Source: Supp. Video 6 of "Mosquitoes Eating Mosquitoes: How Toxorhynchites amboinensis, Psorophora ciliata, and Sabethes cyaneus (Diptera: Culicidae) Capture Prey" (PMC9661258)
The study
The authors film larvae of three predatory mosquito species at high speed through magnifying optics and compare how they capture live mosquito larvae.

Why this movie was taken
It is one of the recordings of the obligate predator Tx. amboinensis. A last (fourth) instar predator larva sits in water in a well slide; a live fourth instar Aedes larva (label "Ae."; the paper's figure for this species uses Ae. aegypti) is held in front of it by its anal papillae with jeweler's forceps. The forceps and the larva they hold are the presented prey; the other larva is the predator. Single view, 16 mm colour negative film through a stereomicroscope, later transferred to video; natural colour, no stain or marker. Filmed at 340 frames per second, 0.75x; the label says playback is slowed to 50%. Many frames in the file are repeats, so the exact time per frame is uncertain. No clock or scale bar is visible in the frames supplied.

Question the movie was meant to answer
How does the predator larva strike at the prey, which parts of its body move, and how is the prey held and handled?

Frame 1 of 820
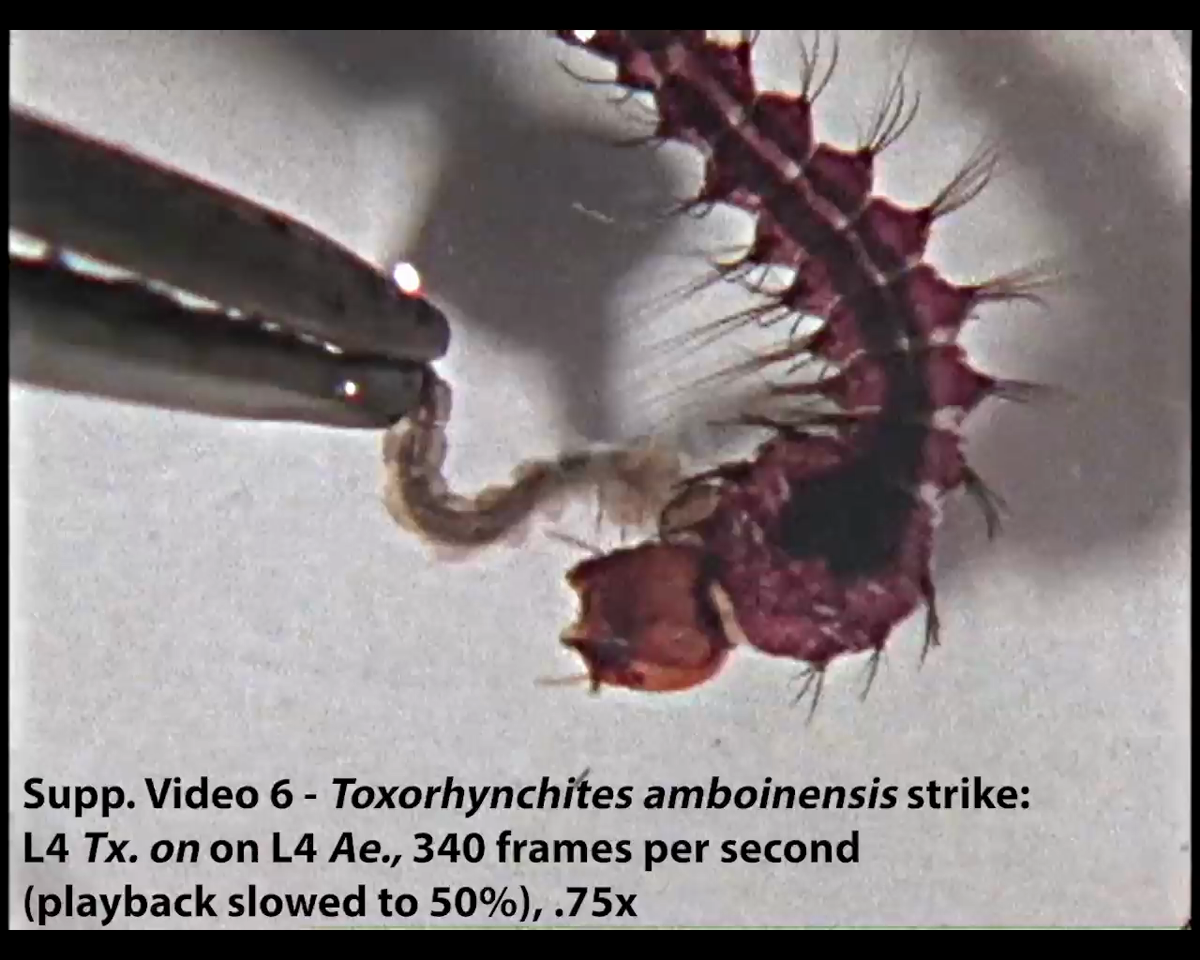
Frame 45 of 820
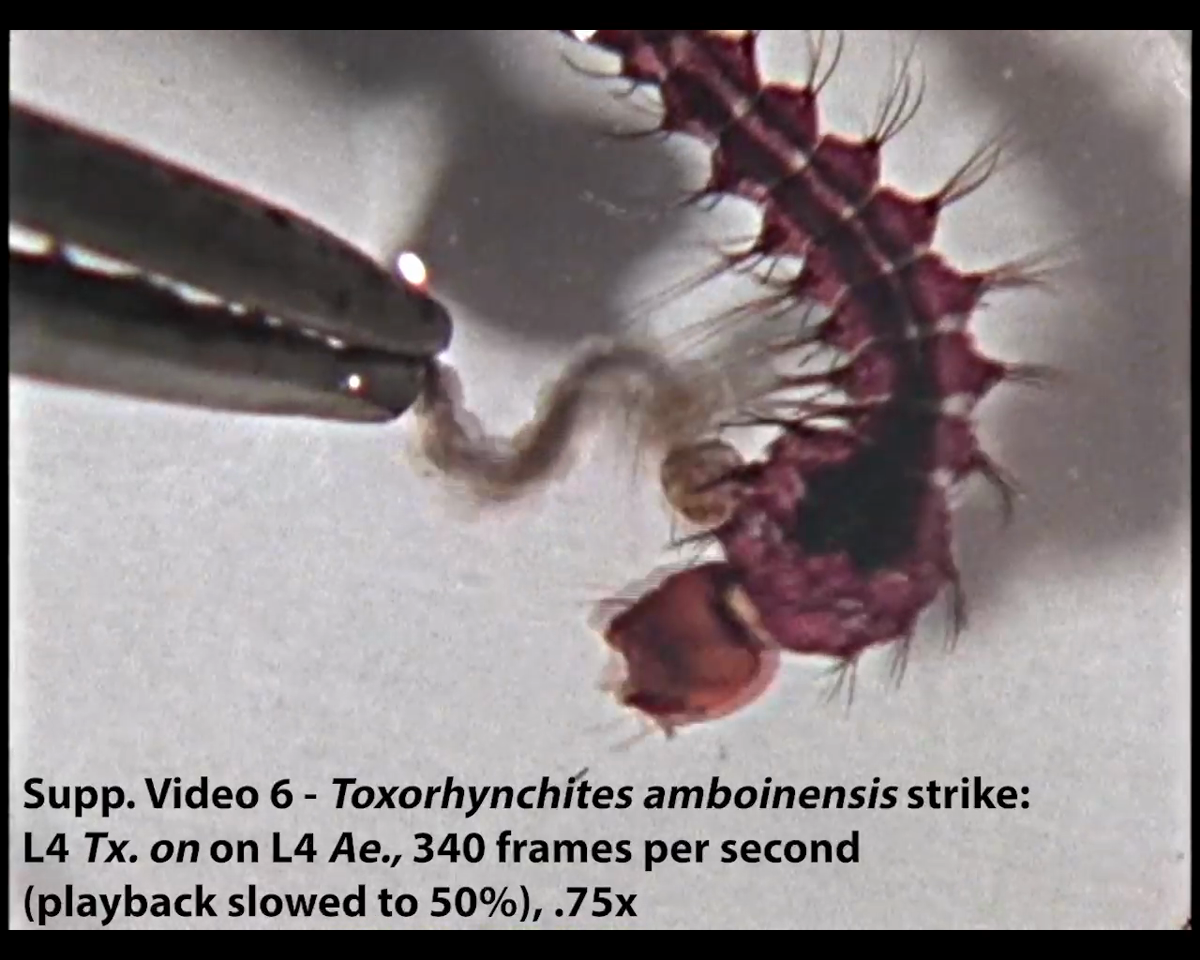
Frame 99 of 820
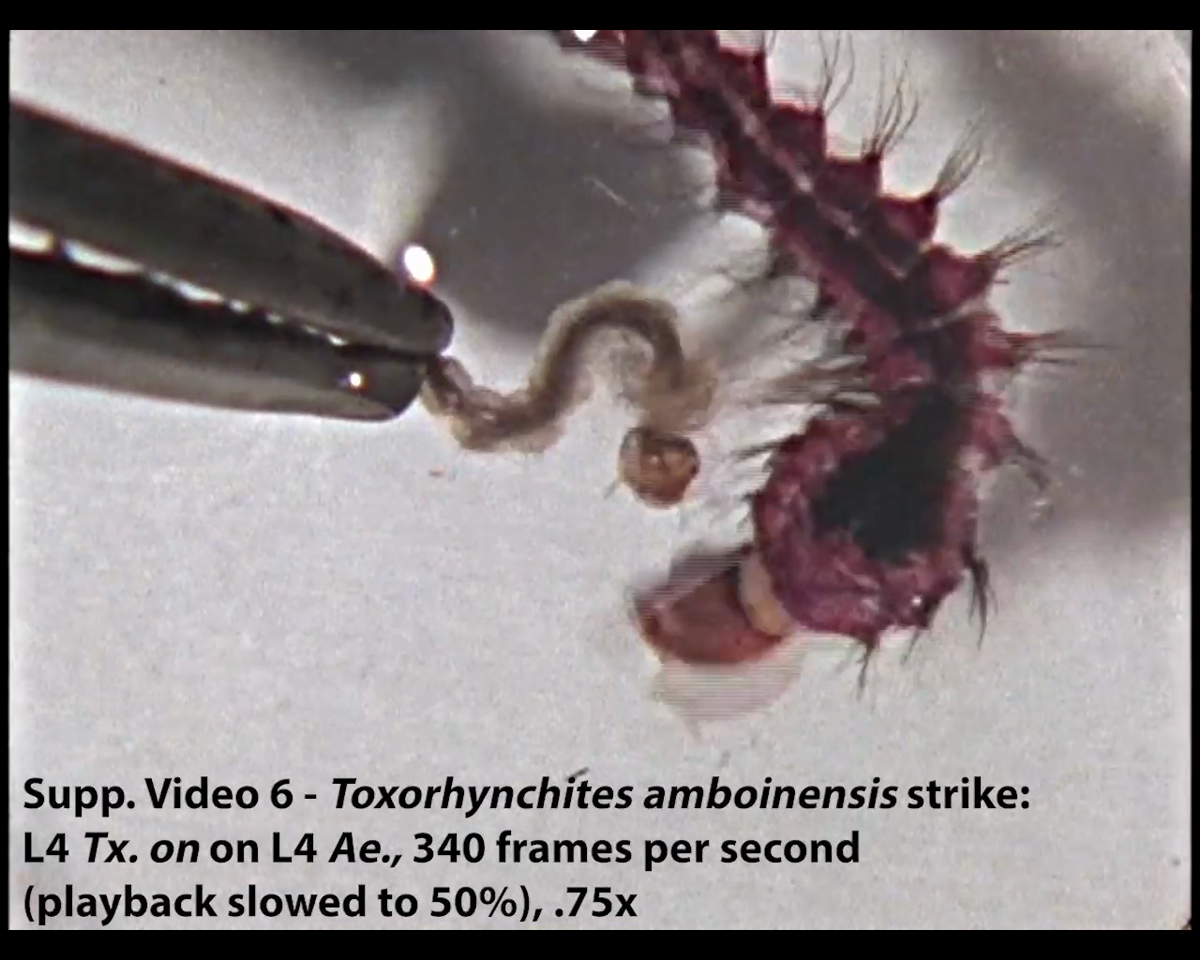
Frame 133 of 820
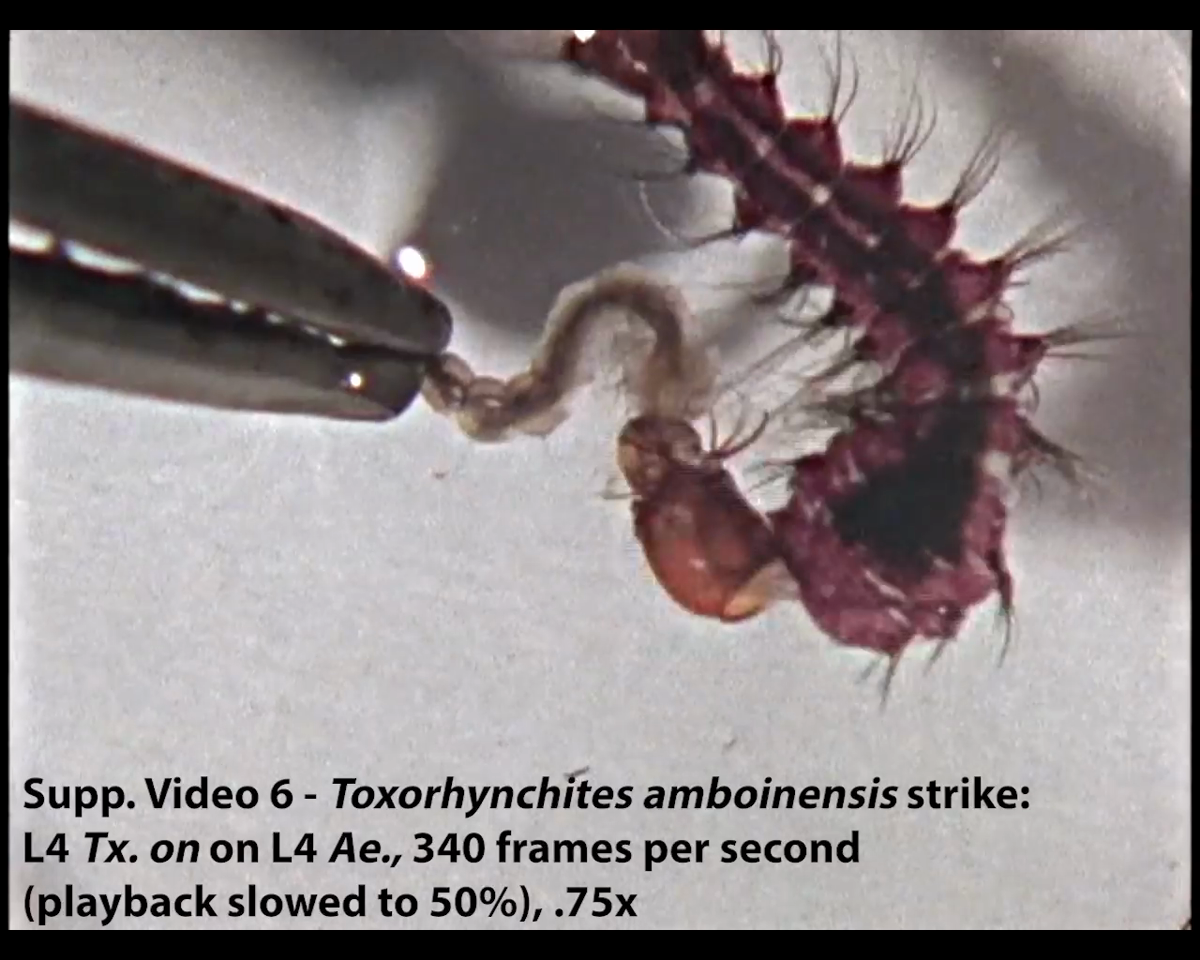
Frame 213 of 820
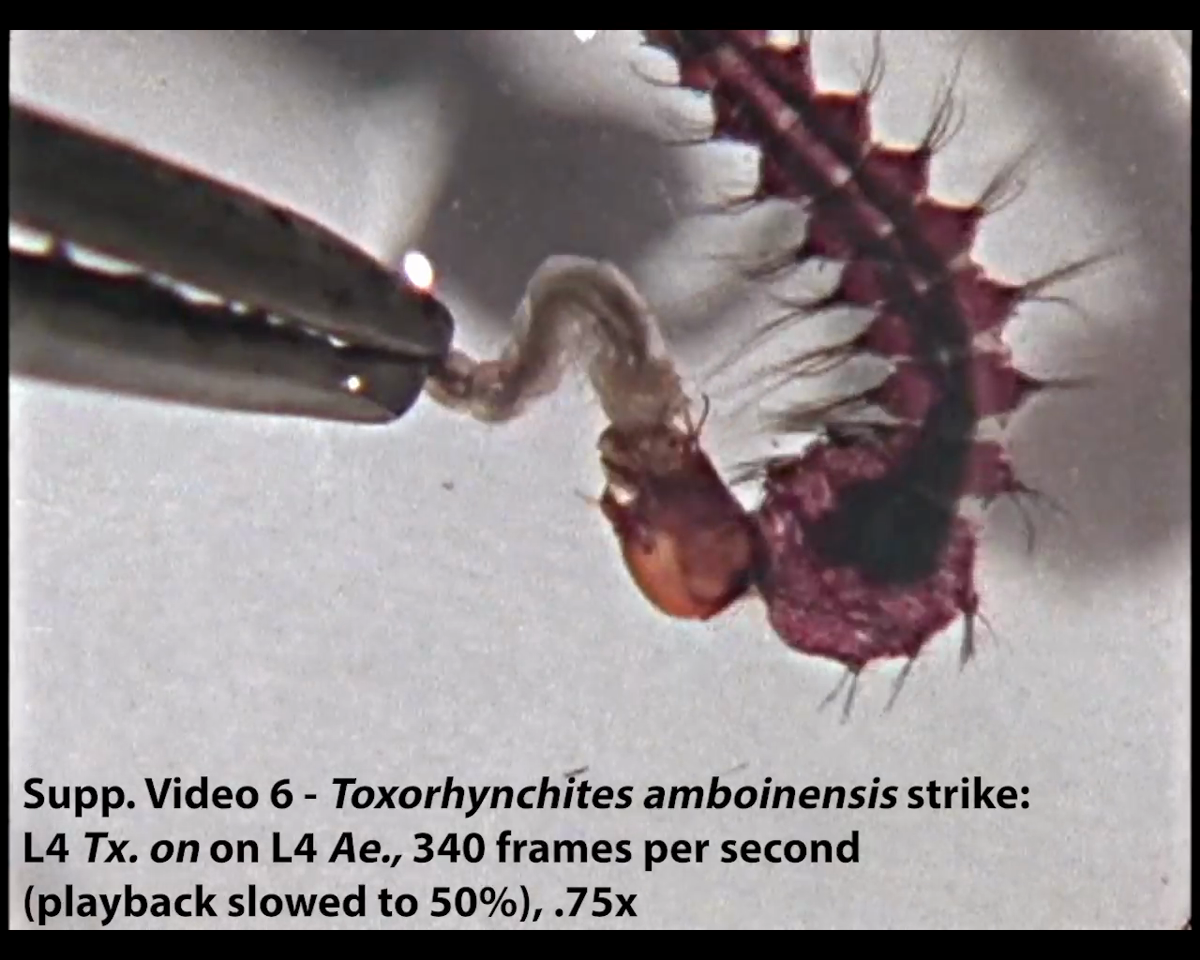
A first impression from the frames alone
The predator turns its head away from the prey before swinging it back into the strike. In frames 1-94 the mouthparts rotate slowly away from the prey while the neck membrane stays a narrow band. From frame 99 to 117 the head reverses and reaches the prey's head. A turn away lengthens the swing and could preload neck muscles or soft cuticle, so it may be a wind-up. It could also be a flinch, because the prey's head lay against or beside the predator's thorax at the start, or passive displacement by the prey. The notes report a similar starting posture in Video S7, but two strikes do not make a rule.

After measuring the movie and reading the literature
Predator's head swings away just before it strikes
In one filmed strike, a predatory mosquito larva's head swings about 20 degrees away from the prey beside its neck in about 12 thousandths of a second, then whips back about 60 degrees to bite; three other filmed strikes show no such turn, and whether it is a reflex, a push or a preparation is untested.

One strike out of five viewed shows the predator's head swinging away from the prey before the bite. What causes it could not be tested: the film holds no force or muscle record, and contact began before the clip.

The file repeats each picture for about 17 frames with a 3:2 transfer pattern, so frames 5-89 hold only six real pictures. Across the first five, about 12 ms, the head rotates about 21 degrees away by landmarks and whole-head registration, 30 by an interior patch. The thorax turns about 7 degrees the same way and shifts sideways, while the forceps hardly move. The neck band stays narrow until frame 105. The head then swings back roughly 60 degrees in three film frames. Two of three measures have the return starting one film frame before the neck extends; the patch does not. The observation holds, except that the turn is slow only on playback.

A wind-up is not shown. At the start the prey's head lies at the junction of predator head and thorax. It clears the head capsule by frames 23-39 and the thorax between 57 and 73. By landmarks the head's turn on the thorax drops from 4.8 to 0.4 degrees per film frame in that last step, as a touch-driven bend or a shove by the prey would predict; the patch shows no such drop, and turning continues after the head capsule is free. Contact is therefore the likelier cause, at about 60%, not a demonstrated one.

Elsewhere the turn is absent wherever it could be measured: S8, same species with prey at the mouth, 1.5 degrees; S9, Psorophora touched by prey, under 1 degree; S10, Psorophora without visible contact, 0.5 degree. The method recovers an imposed 6 degrees. S9 counts against a simple touch reflex, though in another species. S7 starts with the head already turned away, and its only measurable step goes 5 degrees toward the prey. The posture recurs in two of three Toxorhynchites clips; the turn is seen in one.

The paper describes body arching and head twisting and starts all strikes with abdominal constriction and neck extension. Figure 5a shows the turned-away head as the resting position; Figure 7 starts at strike onset; Figures 1 and 8 do not bear on it. Linley 1990, cited for strike variants, could not be read and may describe it. Strikes filmed from before contact, touched at the neck, at the mouth or not at all, would decide.

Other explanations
1. Wind-up that loads neck muscle or cuticle, about 10%. For: it precedes a reversal and a larger, faster swing. Against: absent in 3 of 3 strikes where it could be measured, so it is not needed for a strike; the S7 step goes toward the prey; 2 of 3 measures in S6 show the return starting before the neck extends; no load visible; the paper attributes thrust to abdominal pressure. The needed test (turn angle against swing speed over many strikes) cannot be run: n = 1.
2. Making room so that the mouth can be brought onto prey too close beside the neck, about 15%. For: distance from upper mouth corner to the prey's head grows from 138 to 188 px; S7 also starts turned away; near-frontal S8 has no turn. Against: two clips, one with posture only; part of the growth comes from the prey lifting its own head.
3. Unrelated predator body movement or roll in a single view, about 14%. For: thorax translates right throughout 5-123. Against: head turns more than thorax; landmark length steady.
4. Camera, gate or splice artefact, under 1%: forceps displacement is small and upward, while the head goes down.

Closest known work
Nearest opened paper: PMC9661258 (source). Same behaviour and film; reports head twisting and neck thrust in Tx. strikes and pictures a turned-away start (Fig. 5a). Left as new: only the measured 20-30 deg turn away in the 12 ms before one strike.
Linley 1990 (cited there as the detailed account of strike variants): not reachable, so a prior description cannot be ruled out.
PMC7693308 (Toxorhynchites review, opened, passages only): larvae detect prey by mechanoreceptors; no strike kinematics in the passages.
PMC3637043 (Zophobas pupae, abstract only): touch evokes rapid rotation whose direction depends on the side touched; another insect, body part and function.
PMC7865395 (dragonfly nymph prey capture, abstract only): fast underwater strike with a different organ.

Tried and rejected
Colour segmentation of the head failed (partial masks) and was not used. Whole-head registration had its outline off the head in frame 5, so it was backed by landmarks and an interior patch; the patch disagrees on the reversal at 89 and on the slowing at 57-73. S10 was first passed over as too close to the strike; its 43 pre-strike frames were then measured and show no turn. Searches for wind-ups, Toxorhynchites strikes and touch-directed turns found no report of a turn away in this genus.

